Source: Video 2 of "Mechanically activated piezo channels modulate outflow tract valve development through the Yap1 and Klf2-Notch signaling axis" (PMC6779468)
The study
The authors use live imaging, mutants and reporter lines in zebrafish embryos to test how blood flow, heartbeat and mechanosensitive channels bear on formation of the outflow tract valve.

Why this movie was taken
To change flow, embryos were injected at the one-cell stage with a highly diluted (40 times) morpholino against tnnt2a (troponin T2a), a gene needed for heart contraction. The dilution was meant to alter heart function without dramatically altering heart shape. Knockdown varies between embryos, so they were sorted by heart function into two groups; this movie shows a typical group 2 embryo, and Video 1 a group 1 embryo. It is a single bright field view of a living embryo, with no fluorescent marker. The exact age is not given for the movie (the related measurements were made at 72 hours post fertilisation). No clock or scale bar is visible in the frames supplied, and frame rate and scale are not stated. About half of the frames are repeats.

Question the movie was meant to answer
Does the heart of this embryo beat, and if so, at what rate and how regularly?

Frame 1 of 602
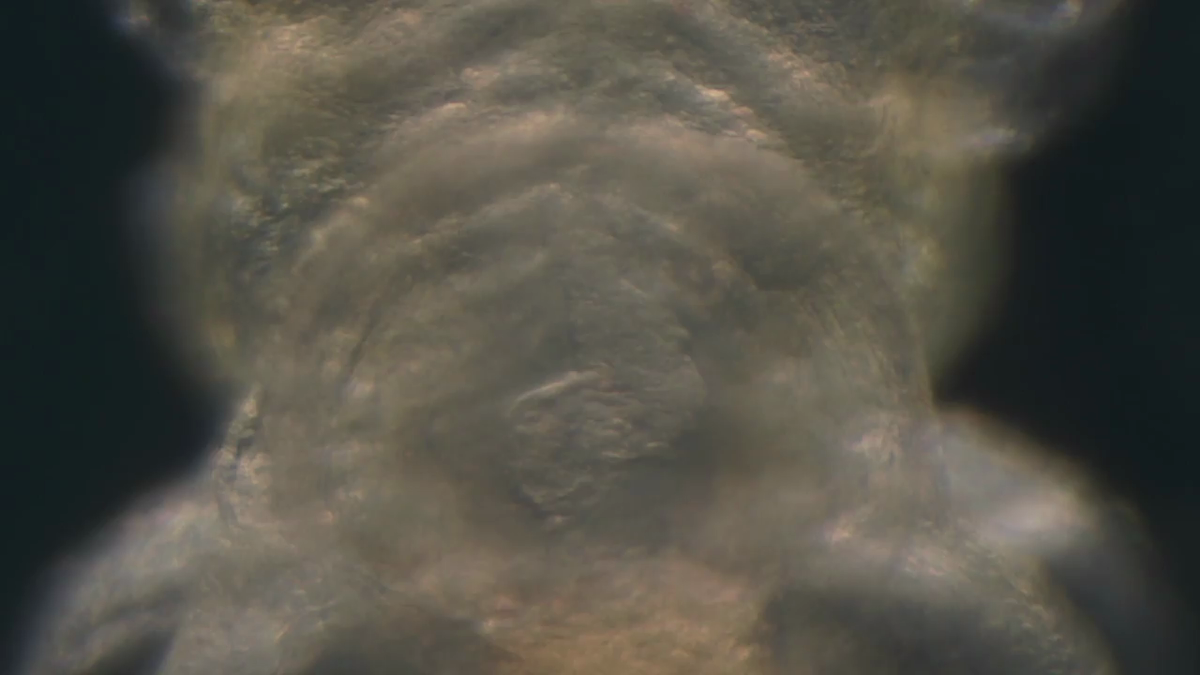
This is the heart of a living zebrafish embryo, apparently viewed from the belly side, with curved tissue of the jaw and pharyngeal arches headward, yolk probably tailward and what are likely the pectoral fin bases flanking it. Normally, pacemaker cells at the inflow start each beat. The atrium contracts first, then after a short delay at the atrioventricular canal the ventricle ejects blood into the outflow tract, where endothelial cells sense the flow and stretch that are thought to guide valve formation.

In cardiomyocytes, troponin T2a anchors the troponin complex to the thin filament, so that calcium can switch on actin-myosin contraction. Strong loss of it is known to silence the heart although electrical excitation can persist. Here the diluted morpholino should leave variable residual protein, so the movie tests whether this group 2 heart contracts at all, and with what rhythm.

For now, the heart is present as a wrinkled patch of tissue at the midline, within a darker, smoother surround that is probably the pericardial cavity. The patch is probably ventricular wall, but without label the chambers cannot be separated confidently. One still cannot distinguish a stopped heart from one caught mid-beat; repeated changes in wall shape would be the evidence of contraction.

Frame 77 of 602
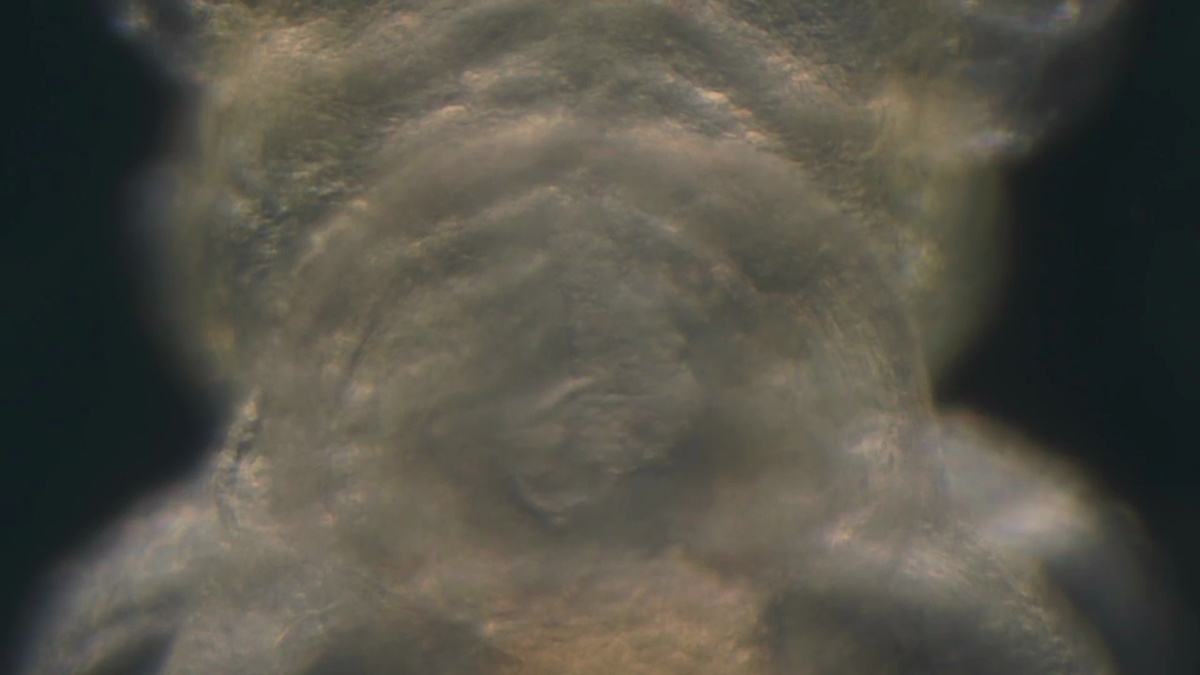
The heart of this embryo is beating, so enough troponin T2a remains for at least part of its muscle to contract. It completes four cycles and starts a fifth: the folded wall turns smooth near frames 6, 24, 41, 58 and 76, about once every 17 to 18 frames. Each time, the folds and the bright headward ridge vanish within about two frames and the tailward edge bulges slightly outward. The folds then return over the next four to six frames, first in the lobe toward the embryo's right and then in the lobe toward its left, and they persist until the next smoothing. The current frame is in the smooth state.

A wall that bulges as it smooths is more likely being filled and stretched, so refolding is probably the muscle shortening. In 3-day zebrafish hearts, ventricular filling is rapid and systole slower (PMC8284633), which fits this order, although tilt through focus could add to it. The tissue headward and to the embryo's left draws inward as the wall bulges, so it may be the atrium emptying into the ventricle, but the bulbus being pulled along is not excluded.

The rhythm looks regular. Without a frame rate no beats per minute can be given, and wall motion does not show how much blood reaches the outflow tract.

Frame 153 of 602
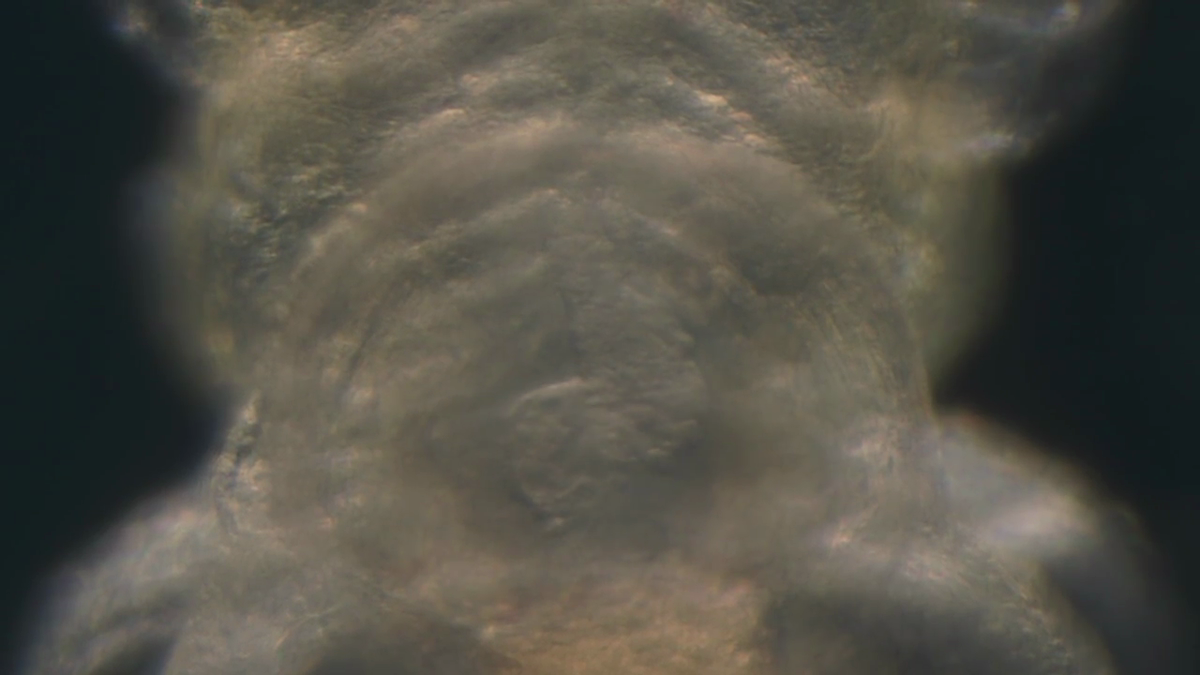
The heart completes about four more beats, so its contraction is sustained rather than a few isolated twitches. The wall smooths abruptly near frames 94, 112, 128 and 146 and refolds after each; in the current frame the folds are returning. Cycle length stays at 17 to 18 frames with no pause or dropped beat, as expected if a pacemaker drives cardiomyocytes that keep enough troponin T2a to answer each excitation.

The edges repeat their opposite movements in every cycle: the folded, probable ventricular wall bulges tailward as it smooths, while the tissue headward and to the embryo's left draws in. That alternation suits two chambers exchanging blood, with the atrium filling the ventricle, and makes simple tilt of one wall a weaker explanation. It does not prove exchange, because one chamber could drag the other.

No blood cells are resolved, so outflow cannot be judged.

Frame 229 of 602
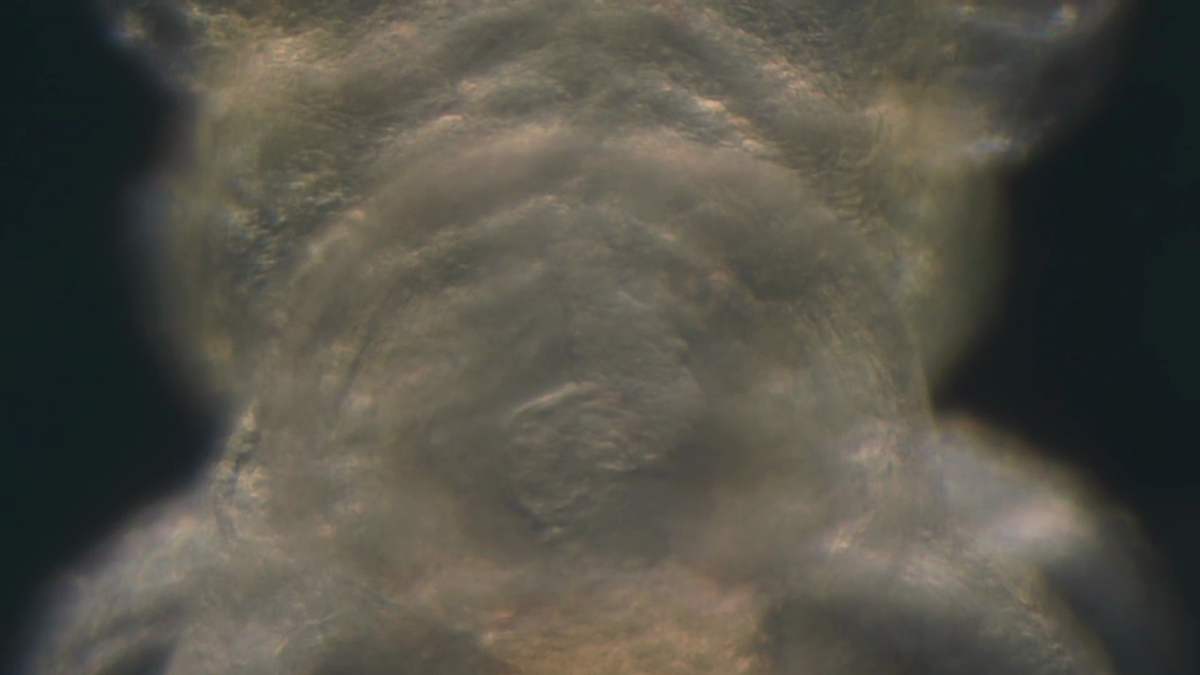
The heart keeps the same rhythm, passing through four more beats, with the wall smoothing near frames 164, 182, 200 and 216. The intervals lie between about 16 and 18 frames, close to the precision set by the repeated frames, so regular pacing still reaches cardiomyocytes that shorten each time. The current frame is fully folded.

Within each beat the outline of the probable ventricle also changes slowly. After refolding, its tailward edge creeps outward while the folds stay sharp, then moves out further as the wall abruptly smooths. Slow passive filling followed by a quick boost from atrial contraction would give that pattern, with folding as the shortened state, although the atrium itself is not identified with certainty.

A faint warm tint beyond the headward-left edge stays constant through the beat, so it is more likely static tissue or pigment than blood moving through a chamber. Forward flow remains unproven.

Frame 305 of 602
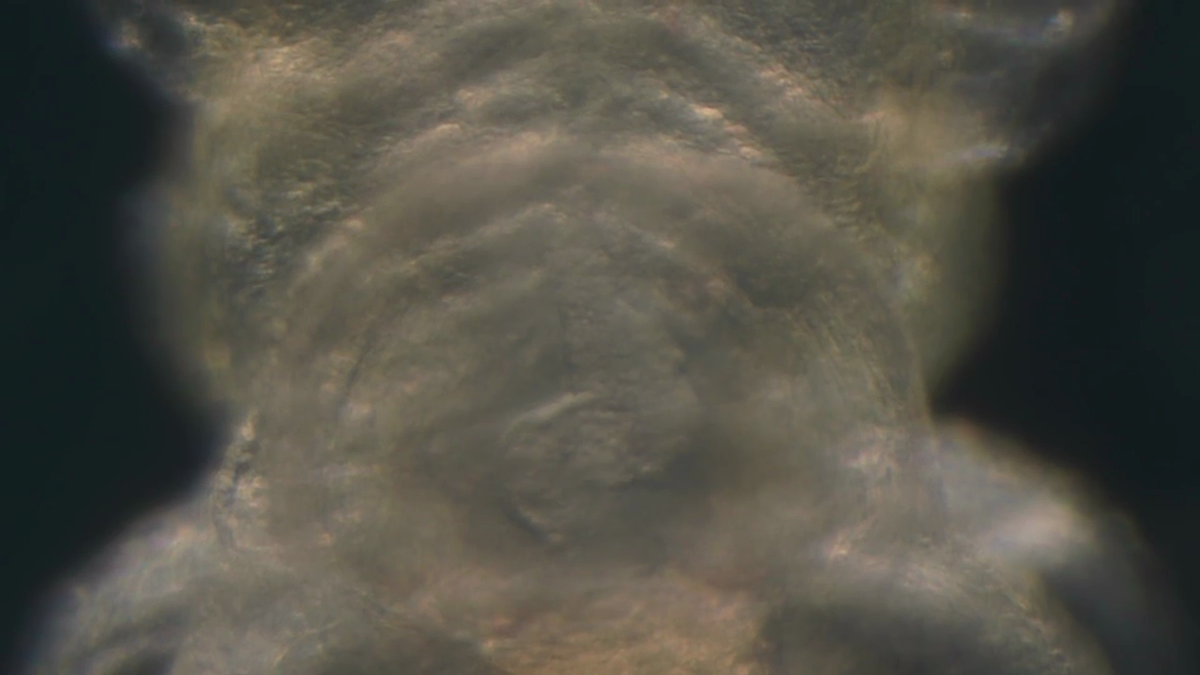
The heart keeps beating steadily halfway through the movie, so residual troponin T2a continues to support repeated shortening. The wall smooths near frames 234, 252, 270 and 288, and the next smoothing is just beginning in the current frame, where the folds fade but the headward ridge is still visible. Successive onsets are about 18 frames apart, with no sign of irregular or weakened beats.

The tissue headward and to the embryo's left still moves opposite to the folded wall, drawing in as the wall bulges. This continues to fit an atrium emptying into the ventricle, with passive pulling as the alternative.

The whole embryo, jaw and fin bases included, is also drifting slowly tailward. The heart's more tailward position is therefore body movement rather than a change in the beat. No blood cells can be followed, so ejection remains unproven.

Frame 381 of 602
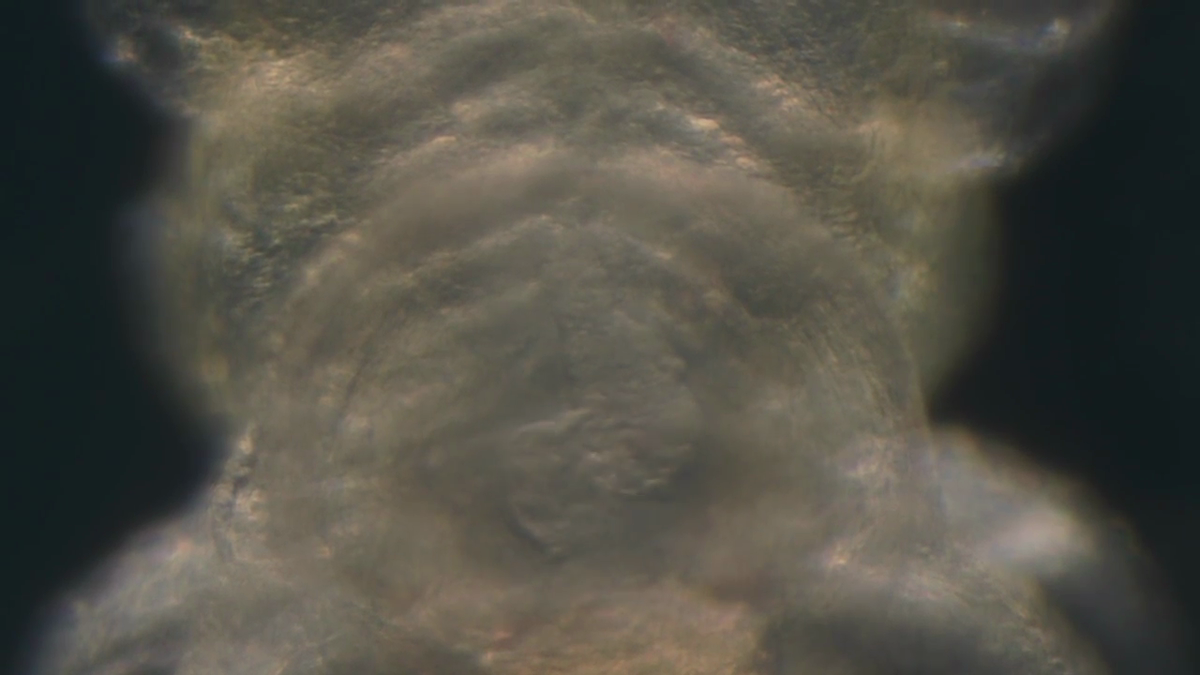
The heart completes four more beats without visible weakening, so cardiomyocytes with residual troponin T2a are still shortening and relaxing in step. Smoothing recurs near frames 324, 342, 360 and 378, again about 18 frames apart. The rhythm is therefore regular within the precision of the sampling.

The current frame falls just after the smooth state. The headward ridge has broken up, and the lobe of the wall toward the embryo's left bulges into the pericardial space while the lobe toward its right is beginning to refold. The two parts do not tighten together: in each beat the right-hand lobe folds first and the left-hand lobe follows a few frames later. That would fit contraction, or displaced blood, passing across the ventricle, though tilt could exaggerate the delay.

The embryo as a whole continues to drift tailward. Still no blood cells can be followed, so whether each beat drives flow through the outflow tract is unknown.

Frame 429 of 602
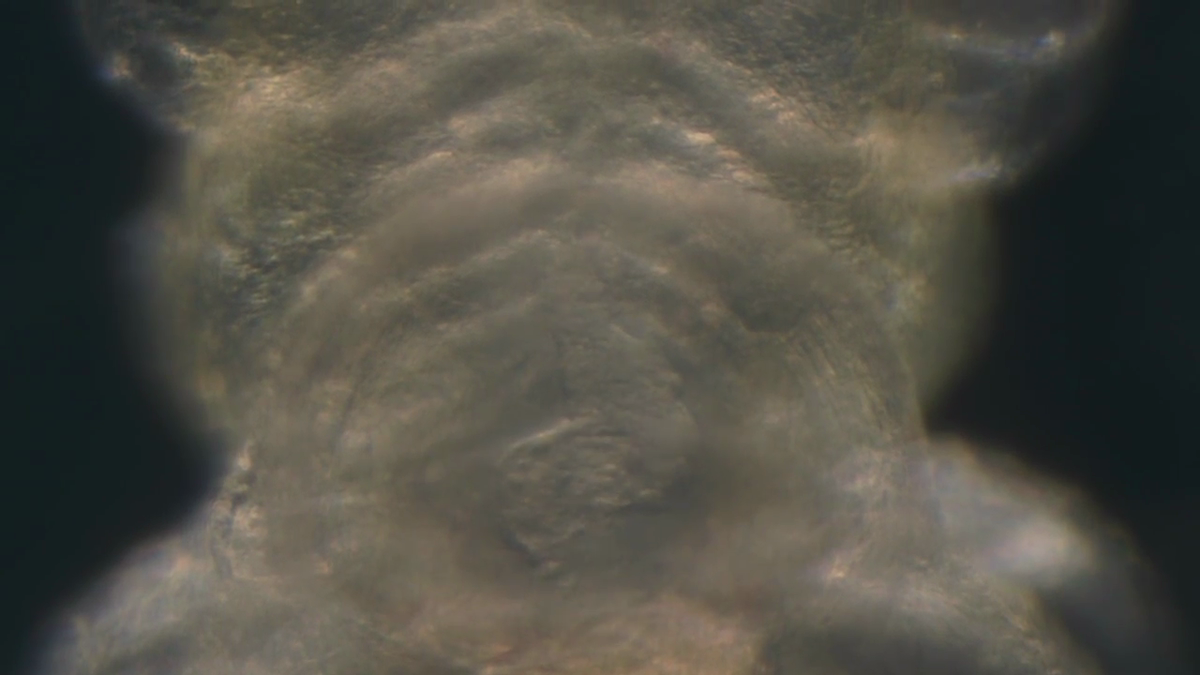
The heart beats nearly three more times over this interval at an unchanged pace. The wall smooths near frames 395 and 413 and refolds after each, and in the current frame it is still folded, just before the next smoothing. The spacing stays close to 18 frames, so pacing is steady and the muscle retains enough troponin T2a to answer each excitation.

The wall spends about two thirds of each cycle folded and only five or six frames smooth or refolding. If folding is the shortened state, the probable ventricle stays small through much of diastole and is stretched only briefly before it contracts. Such dependence on a late filling push is plausible for an embryonic heart, but chamber volume is not measured here.

The whole embryo drifts tailward faster than before, so small shifts of the tissue headward of the wall cannot all be put down to pull from the beat. Ejection itself remains unseen.

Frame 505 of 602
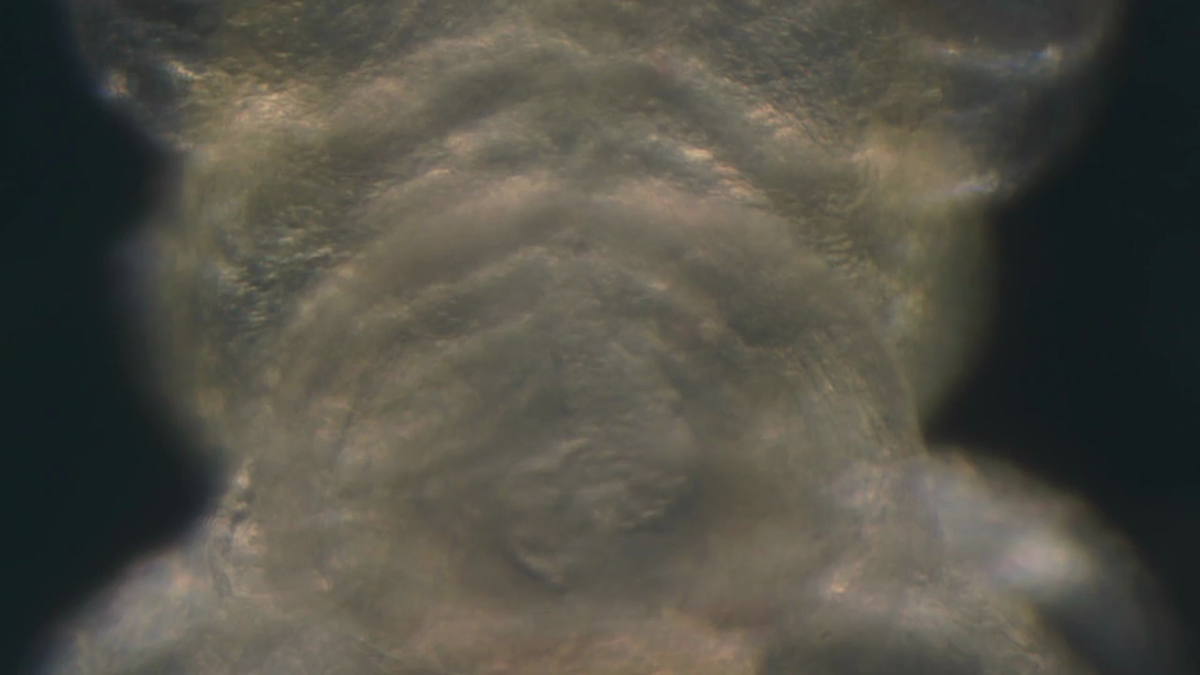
The heart keeps beating, with no sign of arrest or weakening after repeated contraction. It begins five smoothings in this interval, near frames 431, 449, 467, 484 and 502, each followed by refolding until the last, which is under way in the current frame. Intervals range from about 17 to just under 19 frames, which the sampling cannot separate from a perfectly even rhythm. Each excitation still meets enough troponin T2a to make the wall shorten.

The order within the beat is unchanged: the folds and headward ridge vanish abruptly, the lobe toward the embryo's left bulges, and the wall then refolds over several frames, the lobe toward the right first. Quick filling and slower systole remain the best reading.

Jaw, pharyngeal arches, fin bases and heart all move tailward together, quickly at first and then much less. This is movement or tilt of the embryo, and the beat continues through it without a visible change in pace. Whether the contraction ejects blood remains unresolved.

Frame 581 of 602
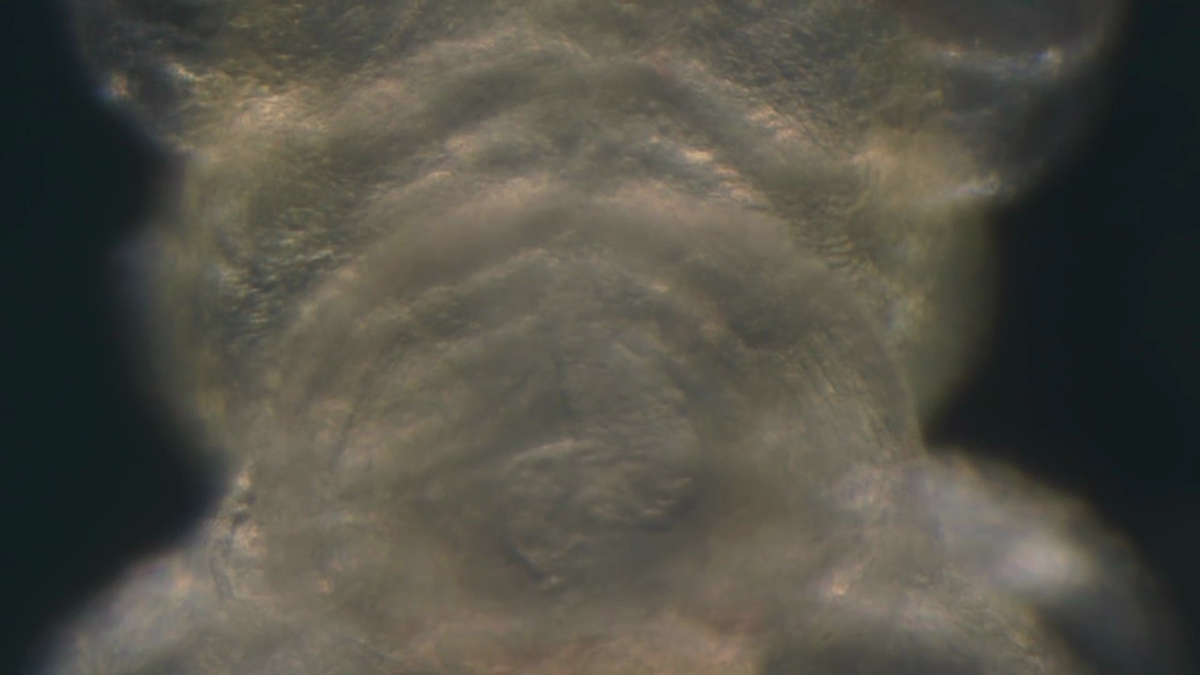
The heart is still beating near the end of the movie, with about four more beats and no arrest or loss of motion. The wall smooths near frames 520, 538, 556 and 576 and is partly refolded in the current frame. Residual troponin T2a therefore sustains contraction throughout.

The last of these intervals is slightly long, about 20 frames against the usual 18. That difference is about the spacing of the distinct images, so it could be a mildly delayed beat or only a timing fault in the recording. It is not a dropped beat, which would leave a gap of about 36 frames.

The ridge still disappears abruptly and rebuilds over several frames. With the wall bulging as it smooths, this continues to fit quick filling followed by slower ventricular shortening. The rate would be about 3.4 beats per minute for each frame per second of playback, if playback is real time. Outflow remains unseen.

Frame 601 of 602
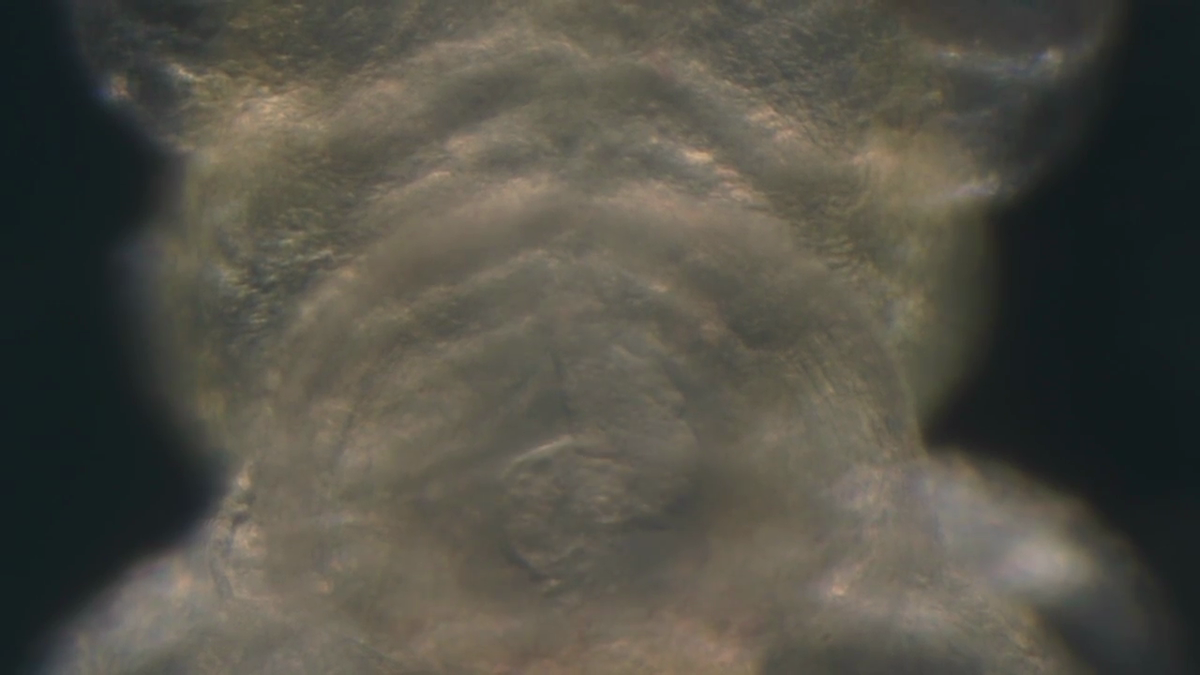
The heart finishes one beat and passes through the next smoothing, and its wall still smooths abruptly and refolds more slowly. From partial refolding at the start, the probable ventricular wall becomes fully folded by about frame 585 and stays so until 591. Its folds and headward ridge are then lost within about two frames, the lobe toward the embryo's left bulges, and the ridge and folds return over the following six to eight frames, so that the current frame is folded again.

Stretching by a quick push of blood from the atrium, followed by calcium-triggered shortening of the ventricle, would produce this order. Folding is therefore most likely ventricular systole and the small volume that follows it, although tilt may add to the change and the chambers are not labelled.

This smoothing comes slightly early, about 16 frames after the previous one, but the refolded state returns at close to the usual spacing of the beats. Residual troponin T2a thus sustains a beat that looks near regular to the end, though its true rate and the outflow it drives remain unmeasured.

